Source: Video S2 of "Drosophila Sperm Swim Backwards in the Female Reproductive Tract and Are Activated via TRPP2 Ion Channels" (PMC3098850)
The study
Amo is the fly homolog of the human channel TRPP2 (PKD2), which is mutated in polycystic kidney disease. The authors ask what Amo does in sperm inside the female, using mutant males, fertility tests and live imaging of labelled sperm.

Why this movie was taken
It is the amo-/- (null mutant) counterpart of a wild type movie. Mutant males were mated to wild type (w1118) females; the lower female reproductive tract was dissected out right after mating and imaged in saline by fast confocal microscopy, starting within five minutes. Sperm tails carry dj-GFP (green); sperm heads carry ProtB-DsRed (magenta in the companion wild type movie). Some clips show the head channel alone, in white. After a title card, clips carry printed labels, such as "seminal receptacle" (a female sperm storage organ); the uterus is also filmed. Acquisition was 15 frames per second; a clock in seconds and a scale bar (50 µm in the last clip) are printed. It is not stated whether the clock restarts between clips.

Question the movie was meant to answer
Where in the female tract are amo-/- sperm found after mating, and how do their heads move?

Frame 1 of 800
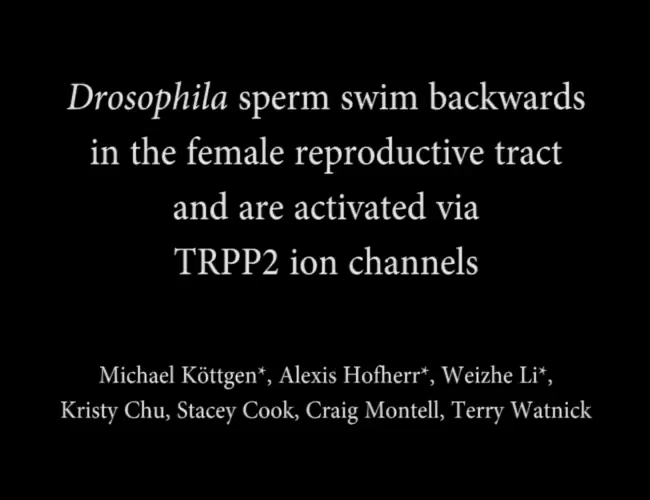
Fly sperm and the female tract that receives them are the system here, but this frame is only the paper's title card, so it shows no cells and tells us nothing yet about where mutant sperm are or whether they move. From other work, a *Drosophila melanogaster* sperm is nearly 2 mm long, almost all of it flagellum, with a needle-like head about 10 µm long. The male deposits sperm in the uterus, and within minutes to an hour some normally move into storage, mostly in the seminal receptacle, a long, narrow, coiled blind tube, and fewer in the paired spermathecae. Stored sperm then fertilize eggs as they pass through the uterus.

Dj-GFP marks mitochondrial material along the tail, and ProtB-DsRed marks the protamine-packed nucleus, so head movement can be followed within a dense tangle of tails. Amo is a TRPP2-type cation channel reported on sperm, where calcium entry could plausibly alter the flagellar beat.

Removing Amo from the male's sperm, with a wild type female, tests whether sperm need it to reach storage and how their heads move without it. The title claims backward swimming and TRPP2-dependent activation; those are the paper's conclusions, to be checked against the clips. An empty receptacle alone would not separate failed swimming from failed guidance or entry.

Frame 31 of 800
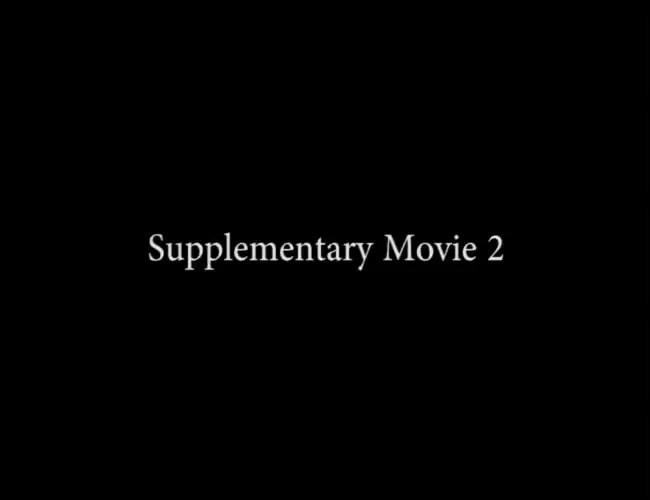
The sperm and the female tract are still not in view: this is a second title card, "Supplementary Movie 2", so no biological time has passed and nothing yet bears on where amo mutant sperm go or how their heads move.

When the clips start, two readouts should be kept apart. Head and tail markers in the uterus will show whether mutant males transferred sperm at all; their presence or absence in the seminal receptacle will show whether those sperm reached storage. Head movement in the uterus then helps separate explanations: still heads would point to a flagellum that does not beat, whereas moving heads with an empty receptacle would suggest that sperm beat but lack the right waveform, direction or guidance. Because the tract is dissected soon after mating, an empty receptacle could also mean only that entry is delayed, so the wild type movie is the needed comparison.

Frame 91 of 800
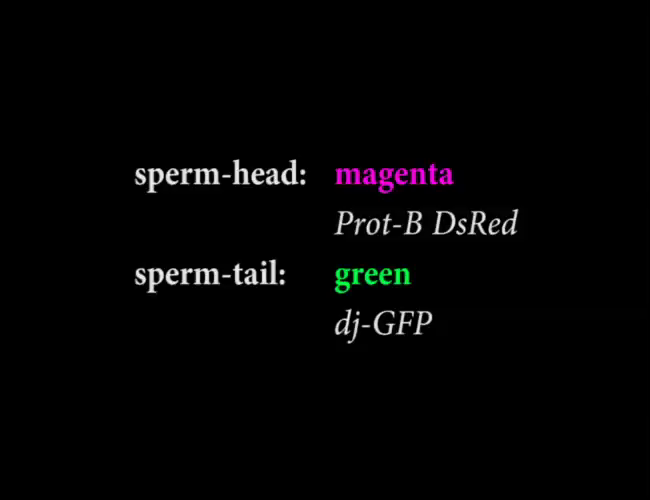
The sperm are still out of view, so this interval adds no evidence about their behaviour; the cards confirm that the clips will show amo-/- sperm in the female tract, with ProtB-DsRed marking heads and dj-GFP marking tails, the same head marker assignment as in the wild type movie.

Both markers are made in the male germline, so any signal inside the unlabelled w1118 female should come from transferred sperm, apart from tissue autofluorescence. The two markers also report different things. ProtB sits in the compact nucleus, so each head can be followed as a separate short rod and its direction read over time. Dj-GFP runs along a tail nearly 2 mm long, so in a packed uterus it will mostly show where the sperm mass lies. A head is pushed or pulled passively by its own flagellum and jostled by neighbours, so head motion is an indirect measure of the beat.

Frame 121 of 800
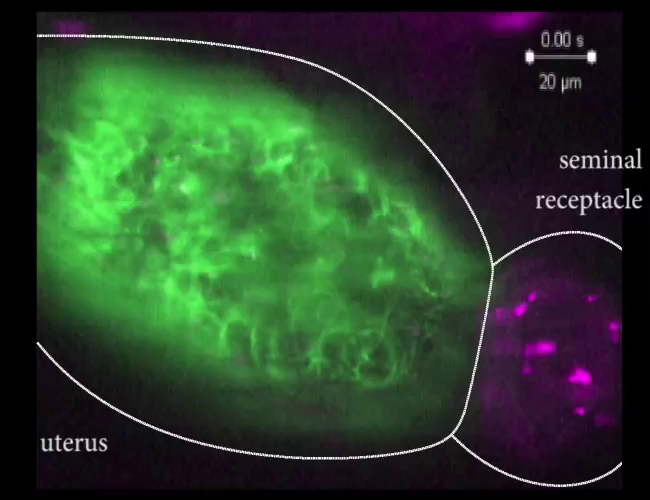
The amo mutant males have transferred sperm, and these now fill the uterus: dj-GFP tails form a dense, looped tangle that reaches toward the seminal receptacle but shows no tail signal beyond its outlined boundary. Failed transfer therefore cannot explain an empty receptacle here. At the receptacle end of the mass, individual tails curl into loops roughly 10-15 µm across, as expected when cells nearly 2 mm long are packed into a chamber far shorter than themselves.

The receptacle does contain spots in the head channel, but they are irregular, come without tails, and resemble signal outside the tract, so they are probably tissue autofluorescence rather than stored heads. In the uterus, ProtB-DsRed heads are barely distinguishable beneath the strong tail signal.

The clock reads 0.00 s, so this is only a starting distribution. It cannot yet separate immotile sperm from beating sperm that fail to enter, or from delayed entry.

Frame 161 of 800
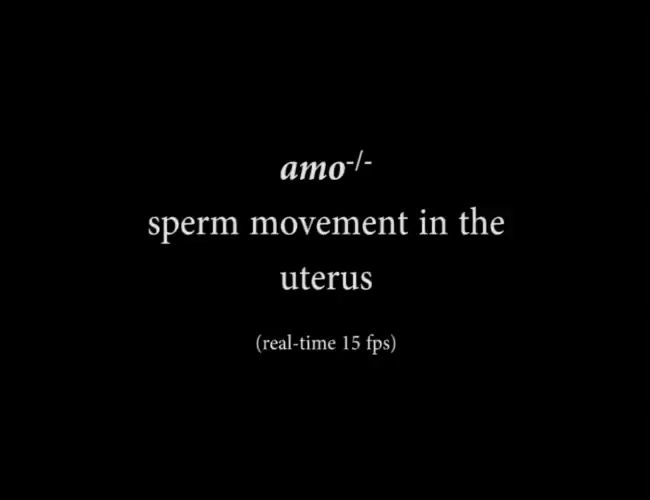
The mutant sperm are out of view because the movie has cut to a card announcing their movement in the uterus in real time, so the loss of the tangle is an edit and tells us nothing about sperm leaving or dying. The distribution evidence so far is still the one sampled view: amo-/- sperm in the uterus, with no tail signal in the visible part of the receptacle.

The next clip moves from where the sperm are to how they move. If Amo were needed for the flagellum to beat at all, heads should stay still or drift together with the tissue. If it instead tunes the beat, probably through calcium entry, heads should move independently but perhaps slowly or in the wrong direction. At 15 frames per second, head paths should be traceable, but beats above about 7 Hz would be undersampled, so head travel will be more reliable than beat frequency.

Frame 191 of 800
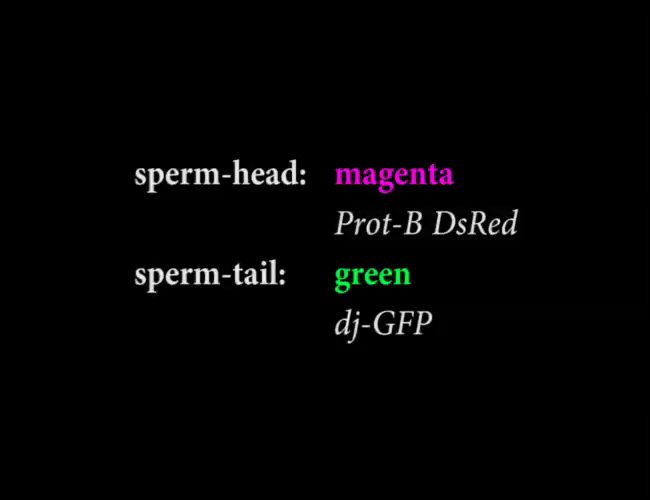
The mutant sperm are still out of view: this card only repeats the marker key, so nothing new is known about how they move in the uterus. It does indicate that the coming clip carries both ProtB-DsRed and dj-GFP, which matters for reading direction.

A head track alone shows that a nucleus travels, but not whether the sperm is swimming head first or tail first; that requires seeing which end of the head joins its tail. In a packed mass this junction will often be hidden, so direction should be judged only from heads whose tail can be traced. Independent movement of neighbouring heads would point to beating flagella, whereas shared shifts would fit contraction of the uterine muscle or drift of the dissected tract.

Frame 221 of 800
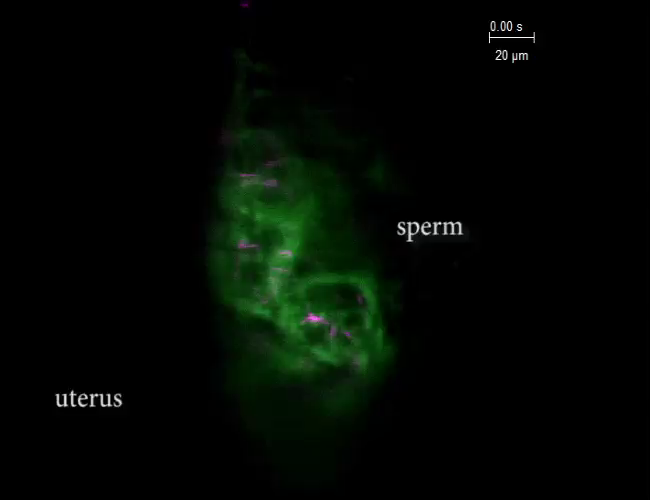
The amo mutant sperm lie in the uterus as a mass about 100 µm long, and individual ProtB-DsRed heads can now be picked out: roughly a dozen short rods, most near 10 µm, as expected for intact needle-shaped nuclei. The heads are scattered through the mass rather than gathered at one end, with a brighter cluster where several probably overlap. Many lie crosswise and a few lengthwise, so the visible heads share no clear heading, although smearing of moving heads during the scan could exaggerate the crosswise ones.

The dj-GFP tails run together in curved bundles around darker gaps, one about 25 µm across. Such coiling fits long flagella confined in a small chamber and would occur whether or not they beat.

The clock reads 0.00 s, so this is the starting arrangement only. No head can be traced securely into its own tail, so swimming direction remains open.

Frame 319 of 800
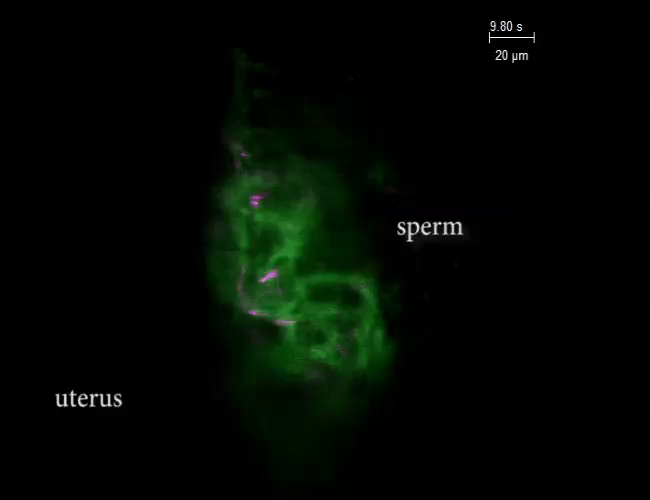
The amo mutant sperm are motile, and at least one travels far and fast: near the end of the mass away from the large tail loop, one ProtB-DsRed head follows a hairpin path for about 45 µm between 0.8 and 1.8 s. Other heads rearrange throughout the uterus within about 10 s, while the dj-GFP mass keeps its outline and the loop stays in place. Uterine contraction or tissue drift would shift heads and mass together, so beating flagella probably drive this movement. That argues against Amo being required for beating itself, though not against a role in waveform or direction.

The bright head cluster inside the loop disperses within the first few seconds. Heads line a curved tail bundle at the edge of the mass at about 2.4-2.8 s, and again, nearly end to end, by 8-10 s, suggesting that packed flagella channel heads along shared paths. Other heads appear and fade, probably by crossing the focal plane.

The mass makes no visible net advance, but 10 s is too short to judge migration into storage. Head-tail junctions remain hidden, so forward and backward swimming cannot yet be distinguished.

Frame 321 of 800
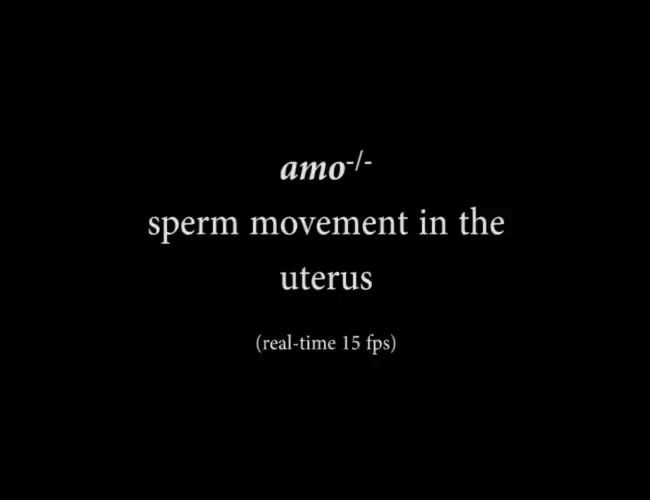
The mutant sperm leave view because the film cuts to a card introducing another real-time clip of amo-/- sperm in the uterus, so their disappearance says nothing about migration or death. When last seen at 9.80 s, the sperm were still held in the uterus as one tangled mass, with several ProtB-DsRed heads strung along the curved tail bundle at its edge.

Motility without Amo is therefore supported, but the open question is what that motion achieves. A flagellum can beat vigorously and still carry its head back and forth, or slide it along neighbouring tails, without moving the cell toward storage. If Amo tunes the beat, probably through calcium entry, the defect would show in the heading and persistence of head paths rather than in whether heads move. The next clip should be read for sustained, directed runs against local shuttling; judging any difference still needs the wild type movie.

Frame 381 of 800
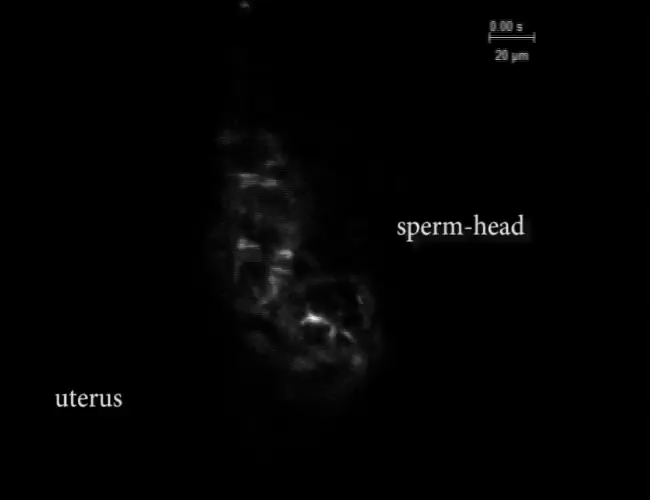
The amo mutant sperm are shown again in the uterus at 0.00 s, now by ProtB-DsRed alone, so their nuclei can be followed without the tails masking them. The heads are spread along a mass about 110 µm long, and the brightest signal is a bent, branching streak of about 20 µm, twice the length of one head, so it is probably several heads overlapping or lying end to end. This arrangement closely matches the start of the two-marker clip, so it is probably the same recording and should not be counted as a second, independent case of motile mutant sperm.

Fainter haze between the sharp heads probably comes from heads out of focus or some leakage of dj-GFP, so it should not be read as extra sperm. Without the tail marker, this view can show the path and persistence of heads, but not whether the head or the tail leads.

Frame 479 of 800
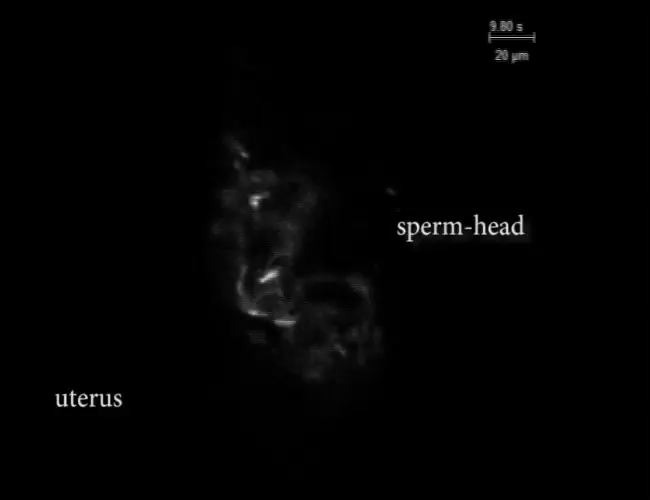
The amo mutant sperm keep redistributing within the uterus while the mass itself stays put, which supports motile flagella moving heads through a fixed tangle. Not all of this is local shuffling: at the end of the mass away from the tail loop, one head runs about 45 µm along a curved path between 0.8 and 1.8 s, several head lengths without a pause, the same run seen in the two-marker clip.

The bright ProtB-DsRed group beside the loop separates into single heads by about 1.6 s, and heads line the loop's lower border at 3.2 s. A neighbouring bend fills more than once: heads ring it at 2.4-2.8 s, others gather there from about 6 s, and by 8.2-9.8 s they form an arc roughly 30 µm long. The heads probably slide along curved paths set by packed tails, pushed or pulled by their own flagella and dragged by neighbours. Others fade and reappear, so focal-plane crossings may account for part of the turnover.

The sequence matches the two-marker clip throughout, so it does not add a second case. No shared heading is evident, and head-first or tail-first travel remains unresolved. Views 0.2 s apart would also miss any beat faster than about 2.5 Hz.

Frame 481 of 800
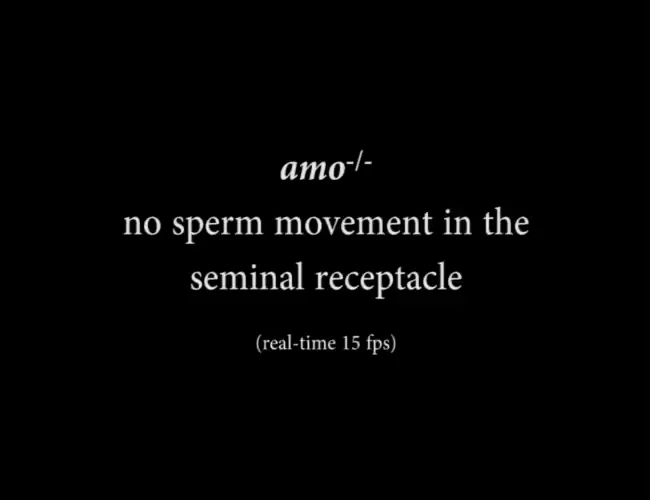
The mutant sperm leave view because the film cuts to a card announcing "no sperm movement in the seminal receptacle", so nothing has happened to the cells themselves; at 9.80 s their heads were still spread through the uterine mass, several lying along the curved bend.

The card's wording is the authors' reading, and it covers two different biological states. If the receptacle holds no sperm, the defect lies before storage, in reaching or entering the tube, which would fit sperm that beat in the uterus but lack the right waveform, direction or guidance. If it holds sperm that stay still, they entered but failed to keep or resume beating there. The earlier overview favours the first, since no dj-GFP tails were seen in the visible receptacle. The coming clip should be checked for rod-shaped heads with tails, because tailless spots that stay still could simply be tissue autofluorescence.

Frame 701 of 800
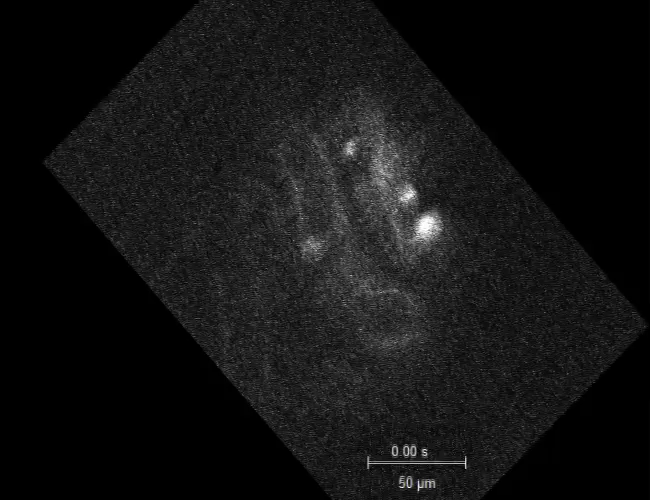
The seminal receptacle holds no recognizable amo mutant sperm during a full 9.8 s clip carrying both markers: its folded tube shows no dj-GFP tails and none of the roughly 10 µm needle-like nuclei seen in the uterus. In the companion wild type movie the receptacle is packed with bright tails and heads, so the contrast is in what the organ contains, although tail-channel display settings could differ.

The head marker's channel does show rounded spots near the tube walls, which lie about 20 µm apart. These spots keep their places and carry no tails. They sharpen and multiply until about 7 s and blur again by 9.8 s, so the tissue's depth relative to focus probably changes. Similar spots lie around sperm-filled folds in the wild type, so they are probably autofluorescent tissue, not clumped heads.

The head-channel view now opening at 0.00 s has the same spots and walls, so it probably replays the same recording. Together this favours failure before storage over sperm that entered and then stopped beating. One tract soon after mating still leaves delayed entry possible.

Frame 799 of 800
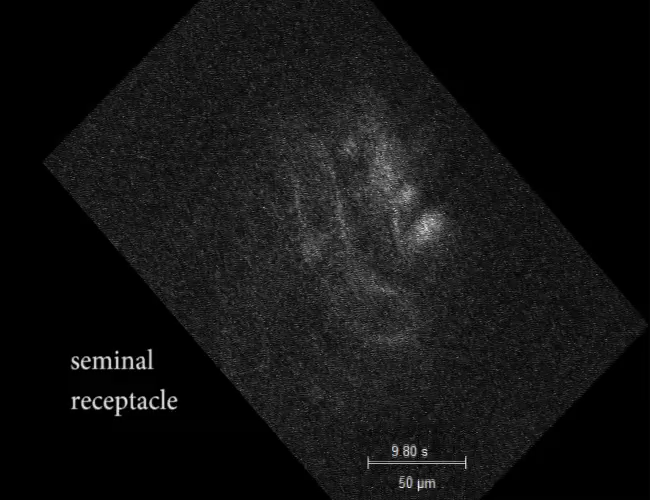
The seminal receptacle shows no moving amo mutant sperm over these 9.8 s: its spots stay in place apart from changes of focus, and no needle-like head crosses the tube, whereas heads in the uterus rearranged within seconds. The sequence matches the two-marker clip throughout, so it repeats that evidence and does not add a second tract.

The plane of focus relative to the tissue changes, slowly at first, then quickly: spots sharpen over several seconds, extra ones flare at about 6.6-7.2 s while the tube walls fade, most of the extra ones are gone by about 7.6 s, and the walls return as the spots blur by 9.8 s. Contraction or movement of the dissected tract could do this, as could refocusing. The spots therefore lie at a different depth from the sharpest walls, probably in surrounding tissue, which supports autofluorescence. Their earlier width was partly defocus, since the smallest is only about 5-6 µm across in focus. Motionless heads whose tails went undetected cannot be fully excluded.

Several depths of this one tract have now been sampled without a sperm, strengthening the case that motile mutant sperm mostly fail before storage. Delayed entry and swimming direction remain unresolved here.

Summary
The male deposits sperm in the uterus, and their flagella, nearly 2 mm long, must carry them into the seminal receptacle for storage. Here the sperm lack Amo. TRPP2 channels are calcium-permeable, and Amo normally sits at the flagellar tip; males lacking it are sterile because sperm fail to reach storage (PMC7802972).

In the overview (0.00 s), dj-GFP tails fill the uterus as a looped tangle reaching toward the receptacle, with none seen inside it, so transfer succeeded. In the uterine clip (0.00-9.80 s), ProtB-DsRed heads rearrange within seconds: one runs about 45 µm between 0.8 and 1.8 s, a cluster beside a tail loop breaks up by 1.6 s, and heads line a neighbouring bend at 2.4-2.8 s and again after about 6 s. The mass keeps its outline, so beating flagella probably move heads along packed tails without moving the mass. The head-only clip is the same recording.

In the receptacle (0.00-9.80 s), shown with both markers and then with the head marker alone, no tail and no needle-like head appears; the spots are probably autofluorescent tissue. Together, the clips suggest that Amo is dispensable for beating but needed for efficient entry into storage.

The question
Largely answered for location. The amo-/- sperm are in the uterus (frame 121), with no recognizable sperm in the receptacle views (frames 121, 541-639 with both markers, and 701-799, the same recording again). In the companion wild type movie the receptacle is packed with labelled sperm, and similar spots lie around its folds, so failure before storage is well supported. Heads with undetected tails cannot be fully excluded, and spermathecae are not shown.

Uterine heads move independently within seconds (frames 221-319, repeated in the head channel at 381-479), following curved paths without an evident shared heading. Head-first versus tail-first travel cannot be judged here because no head-tail junction is resolved. In another movie of the paper (Video S4), a single amo-/- sperm inside a seminal receptacle moves tail first, so losing Amo neither abolishes backward movement nor keeps out every sperm. This movie cannot separate blocked from delayed entry, or show that Amo loss is responsible; that needs later time points, more tracts and rescue of the mutant.

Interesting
1. One head runs about 45 µm in 1 s round a hairpin path (frames 229-239), while others line up nearly end to end along one tail bundle (frames 319 and 479). Packed tails may act as tracks, or neighbours may drag heads together. The run and the alignment are clear; the cause is a guess. Mixing a few sperm carrying a different head colour with unlabelled ones, and imaging faster, would show whether neighbours move together.

2. Individual tails curl into loops about 10-15 µm across at the receptacle end of the mass (frame 121). Simple packing could cause this, or a beat with abnormal curvature that hinders entry into a narrow tube. The loops are clear, but their link to Amo is speculative. Loop curvature could be compared in wild type and amo-/- sperm, in the uterus and freed in saline.

3. The receptacle's walls and spots go out of and return to focus over 9.8 s, with the fastest change at about 6.6-7.6 s (frames 607-617, and again at 767-777). Muscle contraction might help draw sperm in, but tissue movement or refocusing is equally plausible; confidence is low. Imaging volumes with a muscle calcium reporter, with and without sperm, would test this.

